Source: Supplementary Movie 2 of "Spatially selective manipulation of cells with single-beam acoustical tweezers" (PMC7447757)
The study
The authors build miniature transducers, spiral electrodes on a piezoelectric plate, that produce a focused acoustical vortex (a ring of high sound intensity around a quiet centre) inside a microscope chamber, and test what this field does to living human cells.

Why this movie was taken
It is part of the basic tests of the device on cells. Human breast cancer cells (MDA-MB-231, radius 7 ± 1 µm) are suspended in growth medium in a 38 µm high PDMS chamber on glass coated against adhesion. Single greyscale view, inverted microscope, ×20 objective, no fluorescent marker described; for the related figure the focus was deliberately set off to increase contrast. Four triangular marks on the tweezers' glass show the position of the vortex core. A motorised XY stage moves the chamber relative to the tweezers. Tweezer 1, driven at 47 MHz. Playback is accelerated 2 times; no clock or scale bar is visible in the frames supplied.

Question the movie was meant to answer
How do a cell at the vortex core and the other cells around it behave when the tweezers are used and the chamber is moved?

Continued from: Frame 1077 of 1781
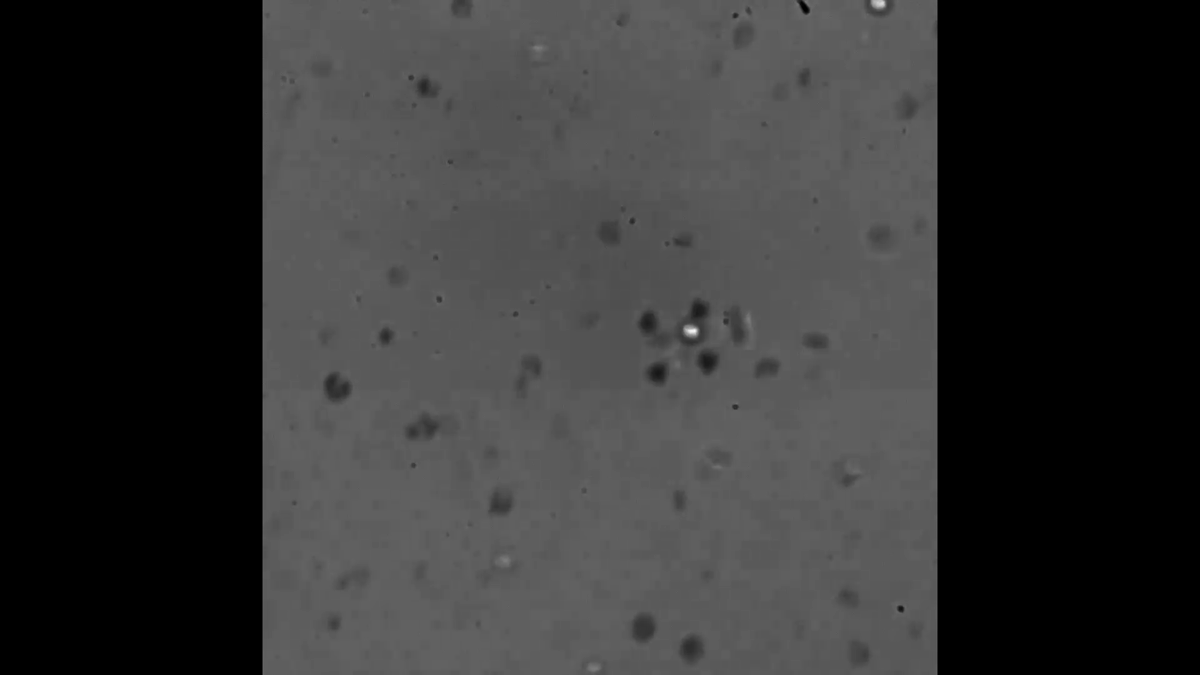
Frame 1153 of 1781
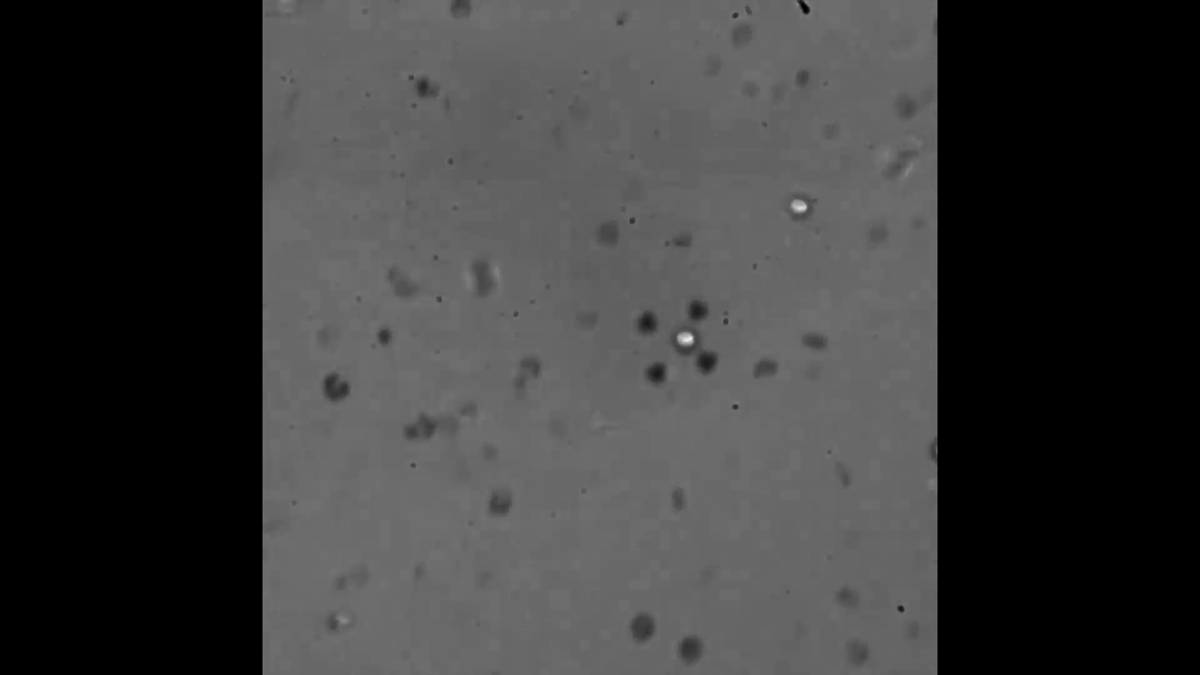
The trap keeps hold of the second cell and carries it back toward its former neighbours. While the chamber stays still, the held cell first jumps abruptly by about two-thirds of a diameter among the marks, reversing its slow creep, so drag cannot explain the shift. A change in drive power or a move between two stable spots in the field is possible.

The chamber then drifts about eleven cell diameters. The held cell stays among the marks, slipping a little under half a diameter in the drift direction, as expected when restoring force balances drag, although this drift is faster than any the first cell was held against. The round cell that comes into view is probably the one that had been the second cell's partner across the first gap: the stage has almost retraced its path since that cell left the field. It moves in step with the translucent patch, which supports placing the patch on a chamber surface. At about eight diameters from the core, it shows no detectable pull, but that is too far to test selectivity. The held cell shows no visible blebs.

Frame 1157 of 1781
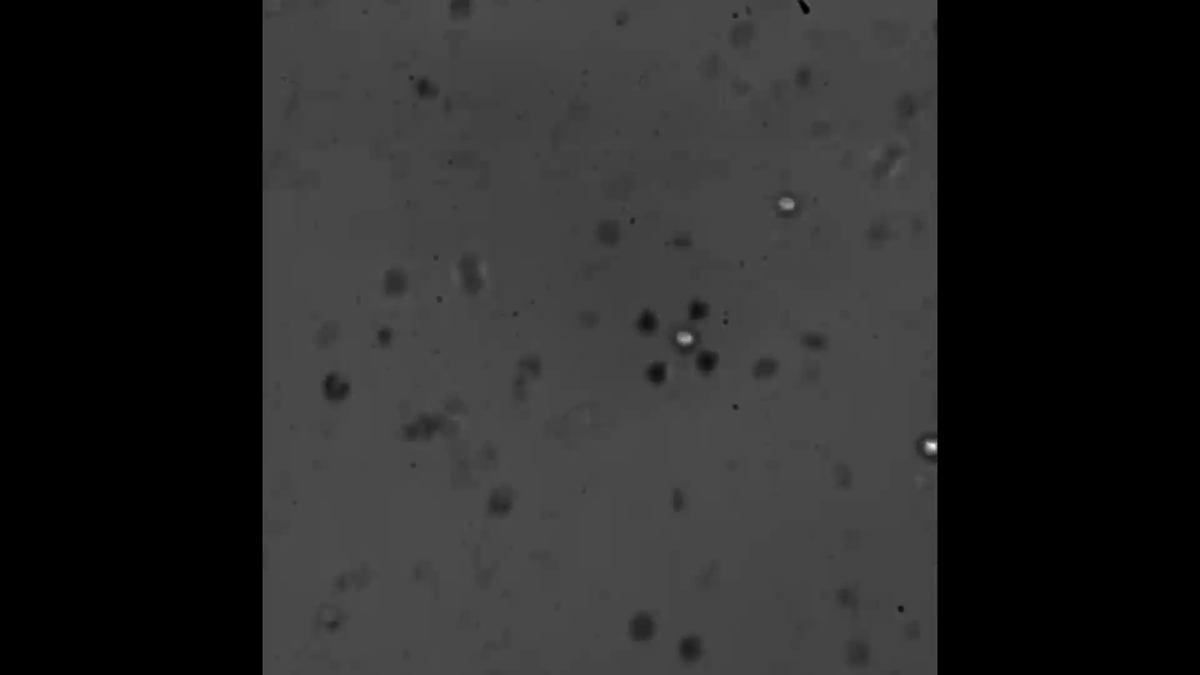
The trap still holds the second cell while the chamber drifts on, so radiation force continues to balance viscous drag. The held cell shows no measurable shift against the marks, while the free neighbour moves by about half a cell diameter. A steady position during continuing drift suggests that the earlier small slip has settled into equilibrium and is not a slow escape.

Another round cell is coming into view at the field edge, carried in by the same stage motion, about twelve diameters from the core. Its spacing from the nearer neighbour matches that of a bright cell seen earlier, so it is probably another member of the original group. The nearer neighbour moves in step with the translucent patches, as expected if the chamber carries both and neither sound nor streaming detectably displaces this cell. It is still seven to eight diameters from the core, so selectivity is not tested here.

The whole scene dims together, so the cells' lower brightness reflects illumination or video processing, not a change in their condition. The fully visible cells remain compact.

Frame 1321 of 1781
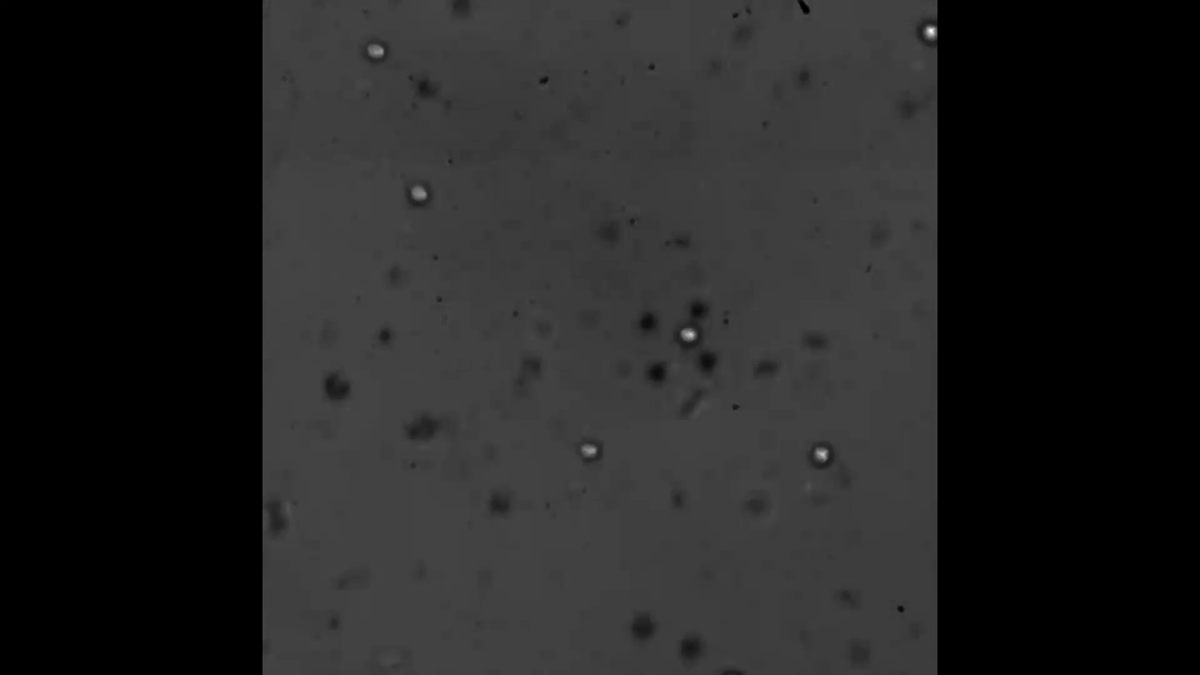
The trap carries the second cell around and between its former neighbours, repeating with another cell what the first did. As the chamber's drift turns through roughly a right angle, the held cell, relative to the chamber, rounds the nearest neighbour and then passes through the gap between it and another cell of the original group, recognisable by its unchanged spacing. It comes within about four and a half diameters of the nearer one. That pair keeps its ten-diameter spacing, so neither is detectably pulled or pushed, though the first cell's pass was a closer test.

A third, brighter cell shifts by about a third of a diameter one way and then the other, relative to both of them, while five to seven diameters from the core, and returns to its place before leaving the field. It is therefore not rigidly fixed; weak outer sound acting on a loosely tethered cell could explain it, as could uneven flow.

The held cell's position varies by only about a quarter of a diameter while the drift turns, where the first cell's swung by about a diameter at similar speeds. The restoring force is therefore stiffer now; higher drive power or a larger cell is possible. A translucent patch crosses the core in step with the chamber, supporting its placement on a surface.

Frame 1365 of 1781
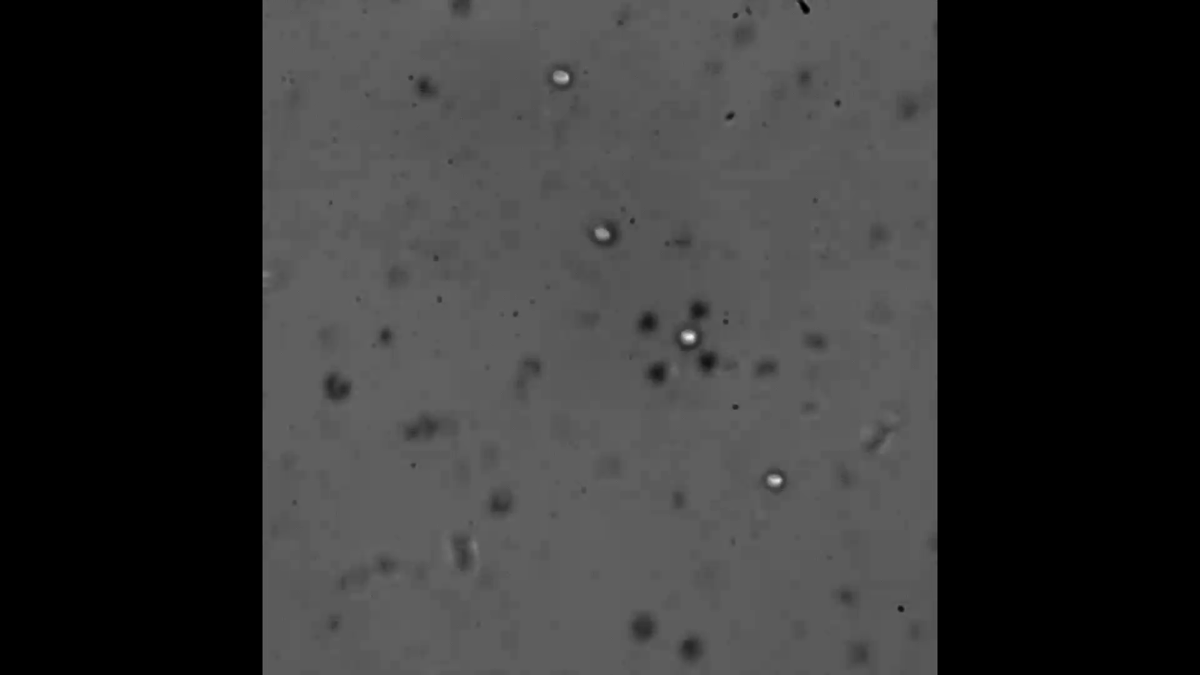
The trap carries the second cell roughly eight diameters sideways relative to the chamber, past one neighbour and toward the opening between it and the next. The held cell ends within about a tenth of a diameter of where it began among the marks, so the restoring force still comfortably exceeds drag.

The free cells do not move as a fully rigid pattern. The neighbour being passed, between five and six diameters from the core, shifts nearly half a diameter toward it relative to a surface patch and has mostly recovered by the end. The neighbour now approaching the core stays in step with the patch until the last few frames, when a slight shift toward the core, about a fifth of a diameter, may be starting about six diameters away. A third cell, at least thirteen diameters from the core, slides about 0.4 diameter against the patch, so it is loose and some slow flow probably acts on it. The passed cell's brief inward move and recovery look more local: weak outer sound acting on a lightly held cell is likely, though uneven flow remains possible. No neighbour is captured, so selectivity holds here. The scene's brightness recovers as a whole, which supports an illumination or video effect.

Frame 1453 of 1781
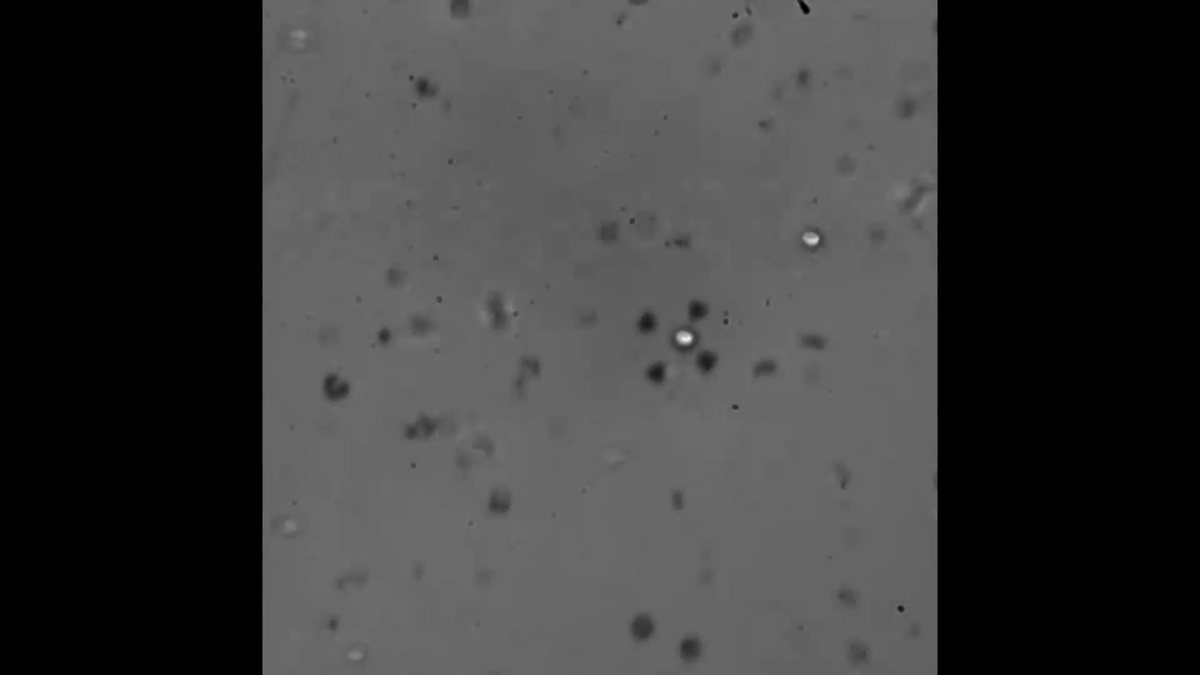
The trap carries the second cell through the opening between two neighbours and out the other side, travelling about eleven diameters relative to the chamber. The drift speeds up partway, then turns sharply at the end. The held cell moves about a quarter diameter with the faster drift, then returns as the drift turns. That is near the measurement limit, but fits an elastic trap in which the restoring force rises until it matches viscous drag.

The two neighbours respond differently. One passes about six diameters from the core in step with a surface patch, so it feels no detectable pull, or else is stuck. The other lags about half a diameter toward the core, at a similar distance, then regains its spacing before leaving the field. A weak, uneven outer sound field could do this, but a freely suspended cell would not spring back when a simple pull ended. A weak tether, outward push or uneven flow remain possible. Neither is captured, and the held cell stays compact.

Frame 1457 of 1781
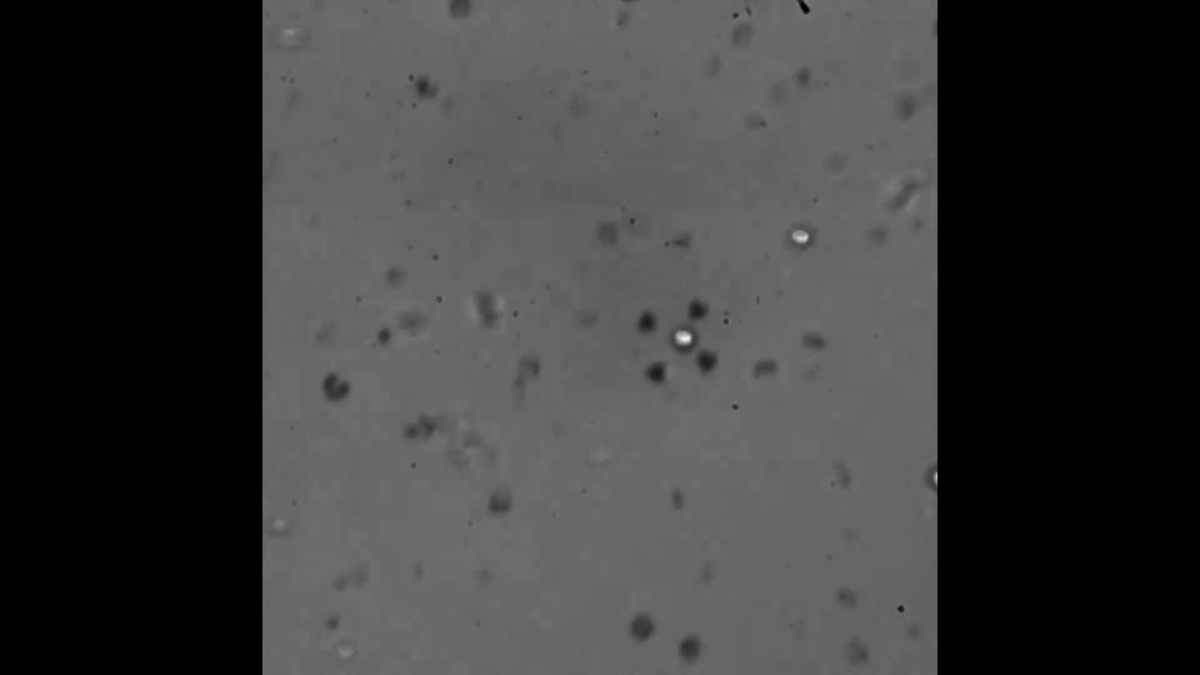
The trap still holds the second cell as the chamber drifts on, so radiation force continues to balance viscous drag. The held cell shows no measurable shift against the marks, while the one free neighbour fully in view moves about half a cell diameter and ends roughly seven diameters from the core. Relative to the chamber, the trapped cell is therefore being carried toward that neighbour's side, and its steady position again argues against slow escape.

The neighbour moves in step with several pale surface patches, within measurement error, so neither the outer sound field nor streaming detectably displaces it here. The half-diameter deviations suspected earlier are not repeated, but this interval is too short to exclude a slow pull, and a cell stuck to the glass would look the same. Another cell is just entering the field, about thirteen diameters from the core and probably brought by the stage. Selectivity is not newly tested. The held cell stays compact, without visible blebs.

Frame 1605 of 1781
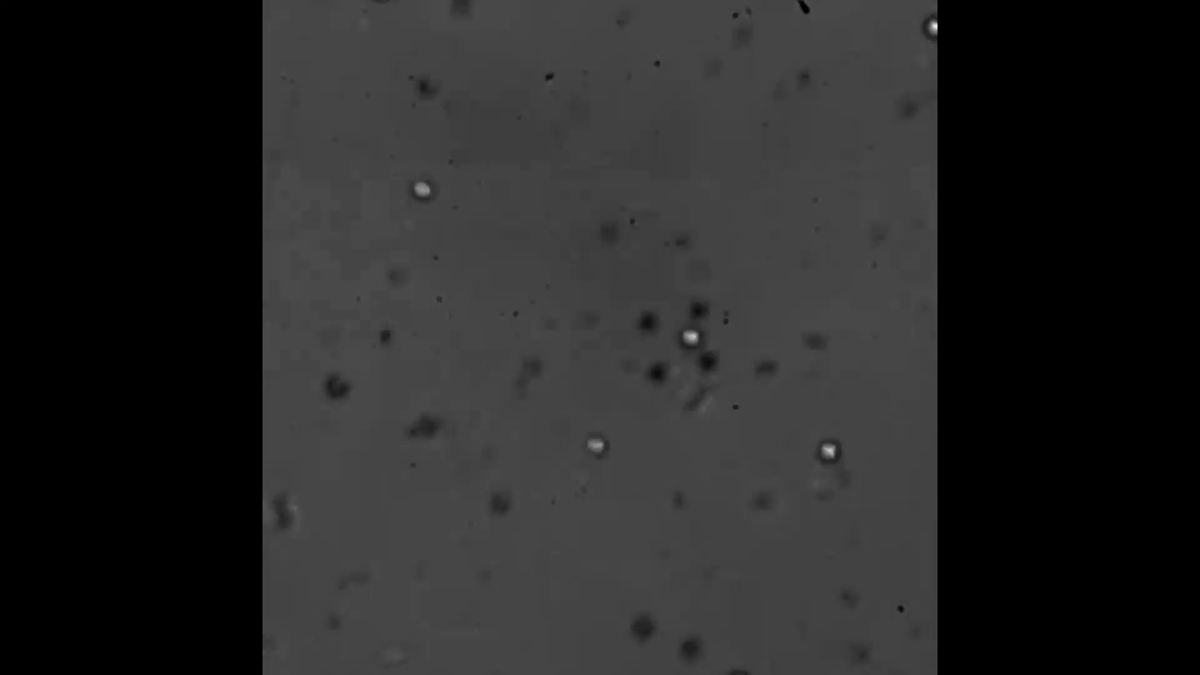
The trap carries the second cell on a hooked path around a free neighbour and through the middle of the gap between that cell and another. As the chamber's drift slows and turns through roughly a right angle, then begins to turn back, the held cell stays among the marks, so radiation force still balances viscous drag.

The two gap cells pass about five diameters from the core, roughly two wavelengths. They keep their ten-diameter spacing and their distances to two other neighbours within measurement error. The half-diameter deviations suspected earlier therefore do not recur, which argues against a consistent long-range pull. The rounded neighbour also moves in step with an elongated surface patch, so it feels no detectable force or streaming, or is stuck. The patch crosses the core uncaptured.

At the last turn, the held cell shifts about a third of a diameter toward the new sideways drift, as an elastic trap under drag would allow. It remains compact, and its release is not yet shown.

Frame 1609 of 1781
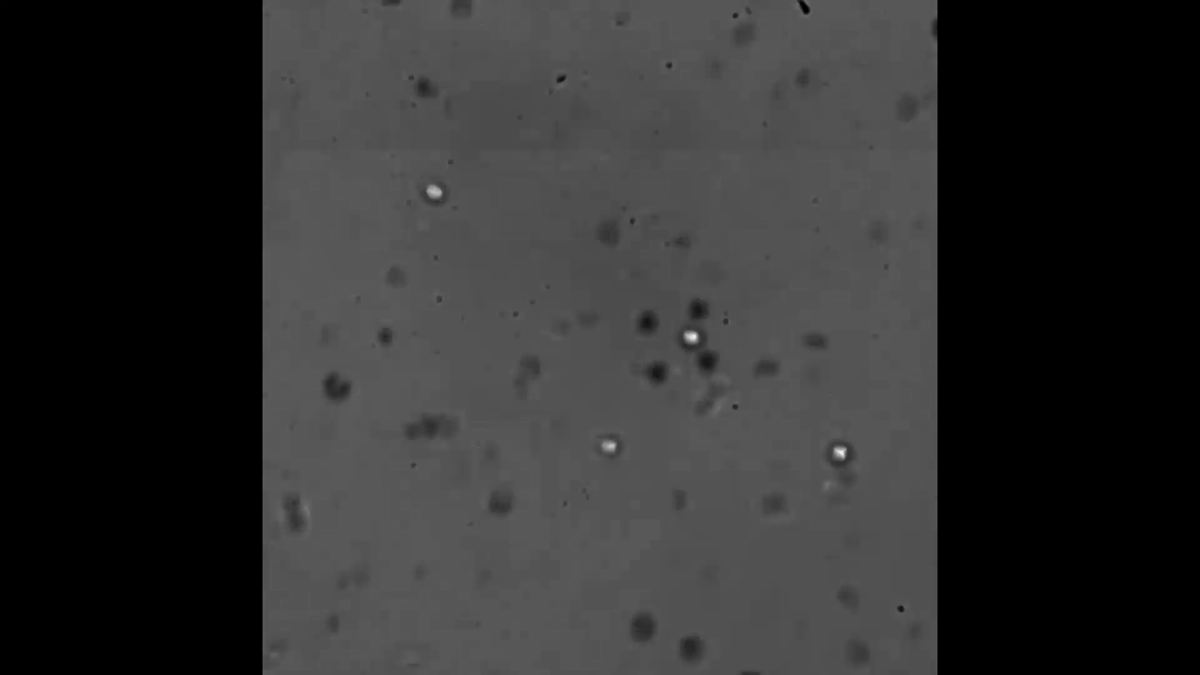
The trap holds the second cell steady as the chamber continues its new sideways drift, so radiation force still balances viscous drag. The three free neighbours fully in view move together by about half a cell diameter, while the held cell shows no measurable shift against the marks. The third-of-a-diameter displacement at the last turn has therefore neither grown nor reversed, which fits a cell settled at a new drag-balanced position and not one escaping, though the interval is short.

The two gap cells keep their ten-diameter spacing within measurement error, and they move in step with the elongated surface patch. At about six and eight diameters from the core, neither shows a detectable response to outer sound or streaming; cells stuck to the glass would look the same. A fourth cell is leaving the field with the chamber.

No neighbour comes close enough to retest selectivity, and release is not yet seen. The held cell stays compact, without visible blebs.

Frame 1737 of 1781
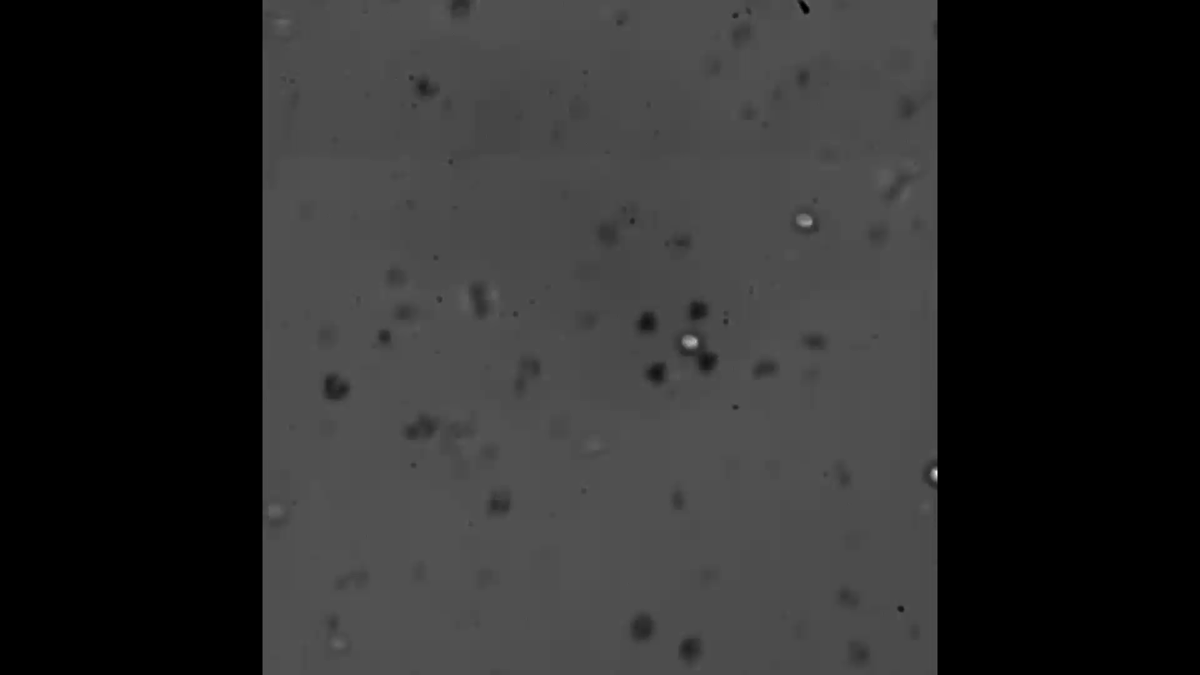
The trap carries the second cell around about half of a free neighbour's circumference, its path relative to the chamber totalling roughly twenty diameters. It first passes through the gap between that neighbour and a second one. The drift then turns through about a right angle, speeds up, and finally swings back, bringing the held cell round toward the neighbour's far side. Radiation force therefore keeps overcoming viscous drag through repeated turns and through some of the fastest drift in the movie so far.

Neither gap cell is captured, but both respond. The rounded neighbour comes within about five diameters of the core, shifts about a third of a diameter toward it, and later sits up to half a diameter outward from its place among the surface patches, where it also ends. The second, between five and six diameters away, shifts about a third of a diameter toward the core and then returns. The patches keep their own spacing, so these are movements of the cells. Reversals with distance fit weak outer sound rings acting on lightly held cells; uneven flow remains possible.

The held cell ends about a quarter diameter from its earlier place, not along the latest drift, so drag alone does not explain the shift. It remains compact, and its release is not yet shown.

